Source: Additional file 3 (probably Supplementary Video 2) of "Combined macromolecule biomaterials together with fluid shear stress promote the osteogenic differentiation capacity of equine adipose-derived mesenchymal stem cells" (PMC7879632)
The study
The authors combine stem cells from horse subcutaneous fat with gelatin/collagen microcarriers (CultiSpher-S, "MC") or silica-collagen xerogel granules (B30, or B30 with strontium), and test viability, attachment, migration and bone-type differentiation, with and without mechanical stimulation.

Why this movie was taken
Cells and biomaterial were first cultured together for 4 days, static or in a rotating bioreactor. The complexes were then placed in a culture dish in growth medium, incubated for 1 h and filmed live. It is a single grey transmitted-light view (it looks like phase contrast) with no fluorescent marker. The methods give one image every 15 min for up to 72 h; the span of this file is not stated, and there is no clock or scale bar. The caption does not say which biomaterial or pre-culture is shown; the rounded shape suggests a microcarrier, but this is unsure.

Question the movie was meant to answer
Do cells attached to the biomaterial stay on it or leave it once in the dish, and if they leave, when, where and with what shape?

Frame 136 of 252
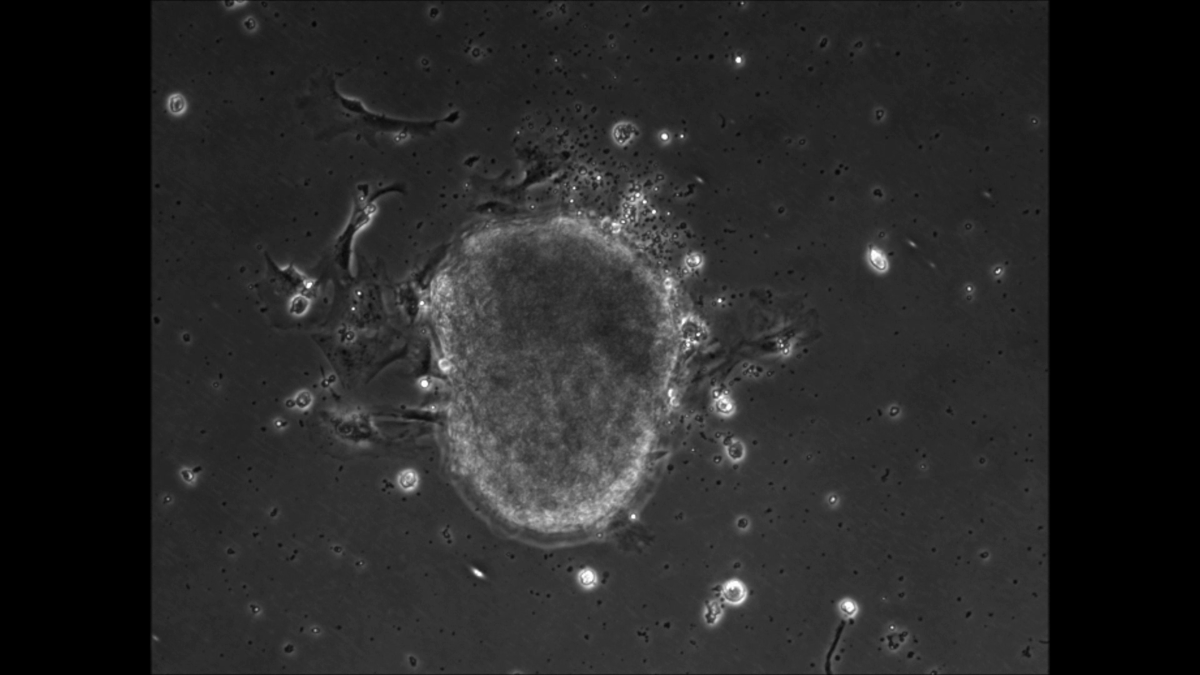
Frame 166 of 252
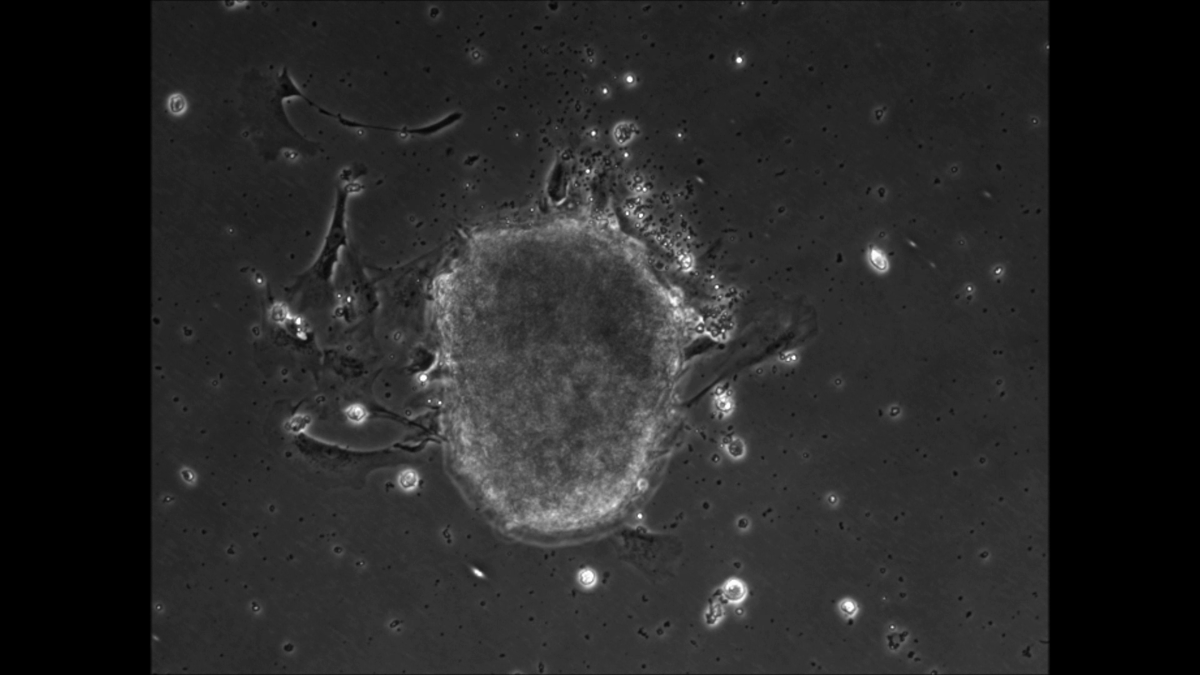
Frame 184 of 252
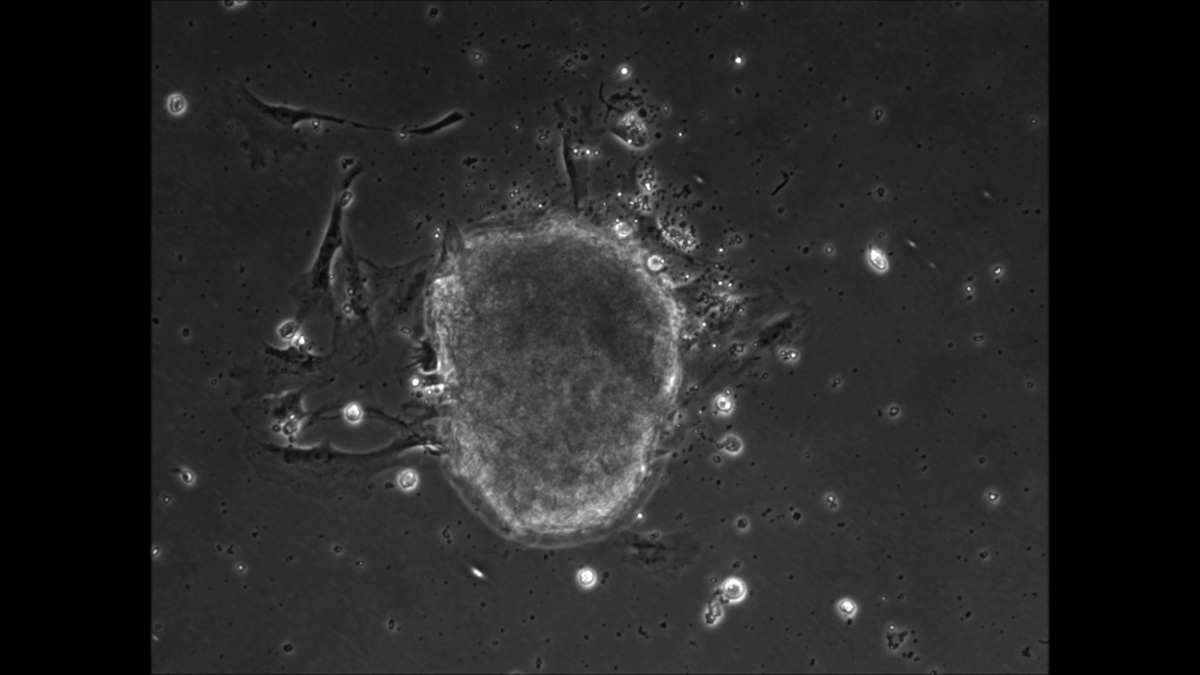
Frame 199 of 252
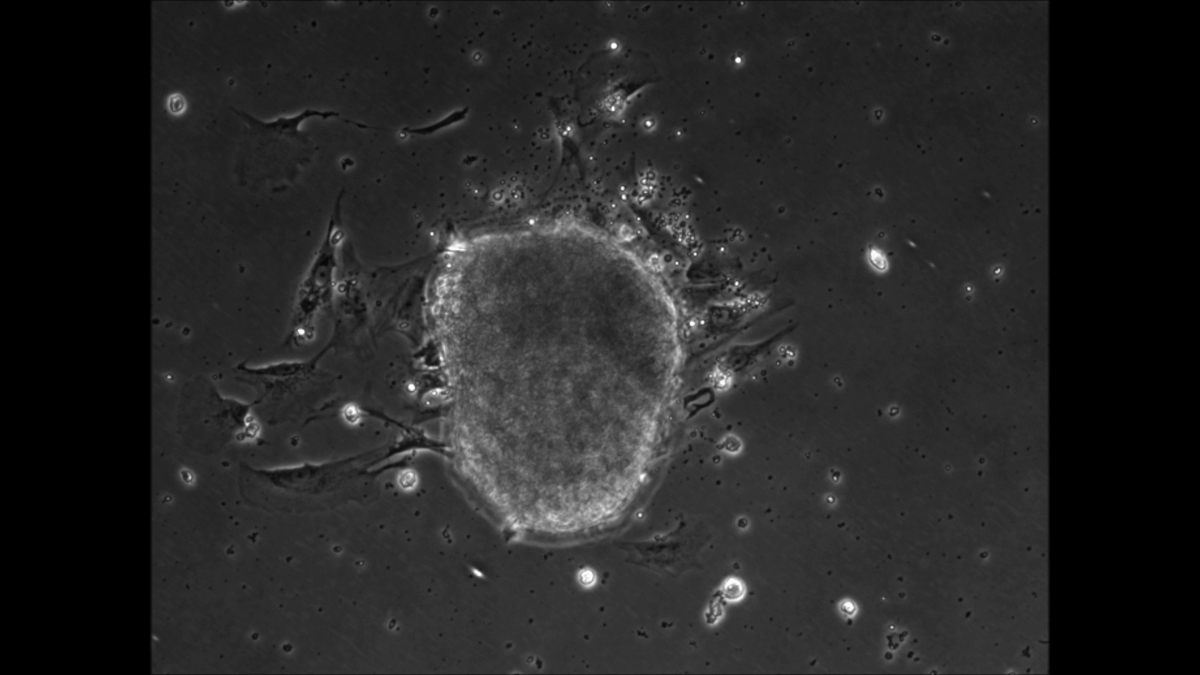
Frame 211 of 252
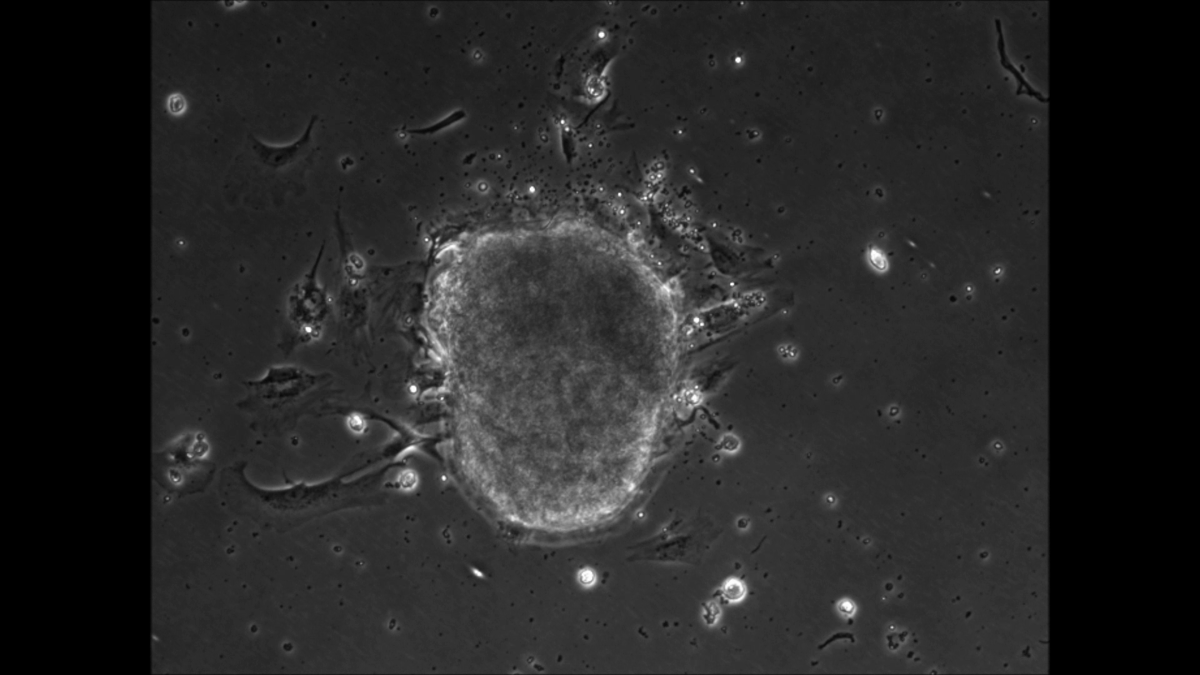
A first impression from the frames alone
A migrating cell tears off a stout rear piece that keeps its rod shape on the plastic to the end. Seen: the cell advanced while its tail stayed put, the middle thinned to a strand (about frames 150-193), the strand vanished by about 207-211, and a dark rod stayed in place with nearly the same shape and angle through frame 250. Known: retraction fibres and small membrane pieces are often left behind by migrating cells. Inference: this piece is much stouter than a fibre, and it neither rounds up nor spreads for roughly 3 h after separation. It could be a cytoplast-like fragment or traction-driven fission without mitotic rounding. If it holds a nucleus, this would be an unusual route to two cells. If not, cells seeded from carriers may lose substantial cytoplasm.

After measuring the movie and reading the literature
Crawling stem cells leave stout tail pieces behind
Three crawling horse fat stem cells around one carrier each tore off a stout piece of tail that lay on the dish as a rod for hours; one of the three pieces was then seen to round up into a blebbing ball.

What cannot be tested comes first: with one unlabelled grey channel, whether the piece has a nucleus, an intact membrane or working contractility, and why it tore, are inferences.

The observation itself is correct. The first cell to leave the carrier crawls up and then left over the dish. Its right-hand arm stays put. Body and arm are one object at frames 130-148; a waist becomes a beaded strand and parts between 205 and 211. The piece left is about 60 px long and 7 px wide; its position and angle barely change to frame 250 while a nearby bead shows no drift, although its thresholded area creeps up. With each image held three frames and 15 min per image, this is about 3.25 h.

Additional file 4 continues the same field: frame correlation is highest with the last frames here and the bead is at the same pixel. The rod lasts another 4.25 h with changes at its ends, then within one image becomes a blebbing sphere, next a smooth sphere, and is displaced by or carried on a neighbour. The neighbour's lamella was close at that moment, so the trigger is open.

Counting events, 3 cells clearly tore off stout rods, 1 here and 2 in file 4, plus 1 slender probable case. All come from one complex, and I did not count how many cells crawled out. Rounding was seen in 1 of 3; one other rod was reached by a passing cell and the last was not followed through. One of the later tears happened while another cell crossed the strand. Additional file 2 showed none in sampled frames, which is weak evidence.

The best explanation is failed rear retraction followed by rupture, leaving a cytoplast-like piece. The migrant shows a nucleus and the rod does not. Two cells from one without mitosis is unsupported, since the piece neither spread nor crawled, but it is not excluded without a DNA dye.

The paper reports detachment and outgrowth area; the passages read, Fig. 1 and Additional file 1 do not mention tail pieces. The nearest opened work is rupture of retraction-defective dendritic cells into motile cytoplasts (PMC7265309); large nucleus-free blebbing vesicles are also known (PMC12540046). What is left as new is modest: a static rod phase of hours in untreated mesenchymal cells, with one abrupt rounding. Nuclear and mitochondrial dyes on the rods would decide what they hold.

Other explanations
1. Fission of a binucleate cell without mitosis, nucleus in the rod: about 0.08. For: stout size. Against: no nucleus seen, no spreading or crawling for about 8 h, small sphere. Not excluded without a DNA dye.
2. Separate narrow cell lying against the migrant: about 0.05. For: small dark knob at the tail end at frames 127-148. Against: a single tapering arm at 100-124 and no arriving cell.
3. Drifting fibre, debris or dish mark: below 0.03. Against: formed continuously from the cell, later rounded.
4. Piece dead and fixed to plastic from the break: about 0.05. Against: its ends change and it rounds with blebs.
Trigger of the rounding is open: ageing or apoptosis-like collapse, or a neighbour whose lamella was about 15-20 px away at frame 55 and touching at 58.

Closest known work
Nearest opened: PMC7265309 (passages read): dendritic cells without microtubules or Lfc fail to retract arms, rupture and fragment into migratory cytoplasts. Same: failed retraction, rupture. Differs: leukocytes, drug or mutant, branching geometry, motile pieces; here untreated stromal cells on a flat dish and a rod that does not crawl.
PMC12540046 (passages read): nucleus-free blebbisomes of about 10 and up to 20 um. Same: large blebbing piece. Differs: formed by bleb retraction; here a stretched tail, blebbing seen once and only at the end. It lists retractosomes from broken retraction fibres (original not opened).
PMC2645504 (passages read): model of crawling-driven cytofission; mutant or multinucleate amoebae.
PMC4773234 (passages read): mesenchymal precursor blebbing; no tail loss in those passages.
PMC11042361 and PMC11473597 (abstracts only): fragments shed in capillary-like channels; migrasomes, much smaller.
Left as new: the hours-long static rod phase in 3 untreated mesenchymal cells, and 1 abrupt rounding.

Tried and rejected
Drift or splice artefact: bead fixed to about 1 px, images simply held for 3 frames. Independent arrival of the rod: rejected by following every image through the break. "Keeps its rod shape to the end": true of this file only. My earlier wording that pieces regularly end in all-or-none collapse: dropped, since rounding was seen in 1 of 3. Of the others, one was reached by a passing cell at about 190-202 and not seen again as a free rod; the other was still a rod at 217, and a bright body lies near its place at 226, but the images between were not examined, so it is not counted. Not done: count of all migrating cells, systematic rod count, frame-by-frame scan of file 2, any label-based test (impossible here). A last literature search was refused for quota.

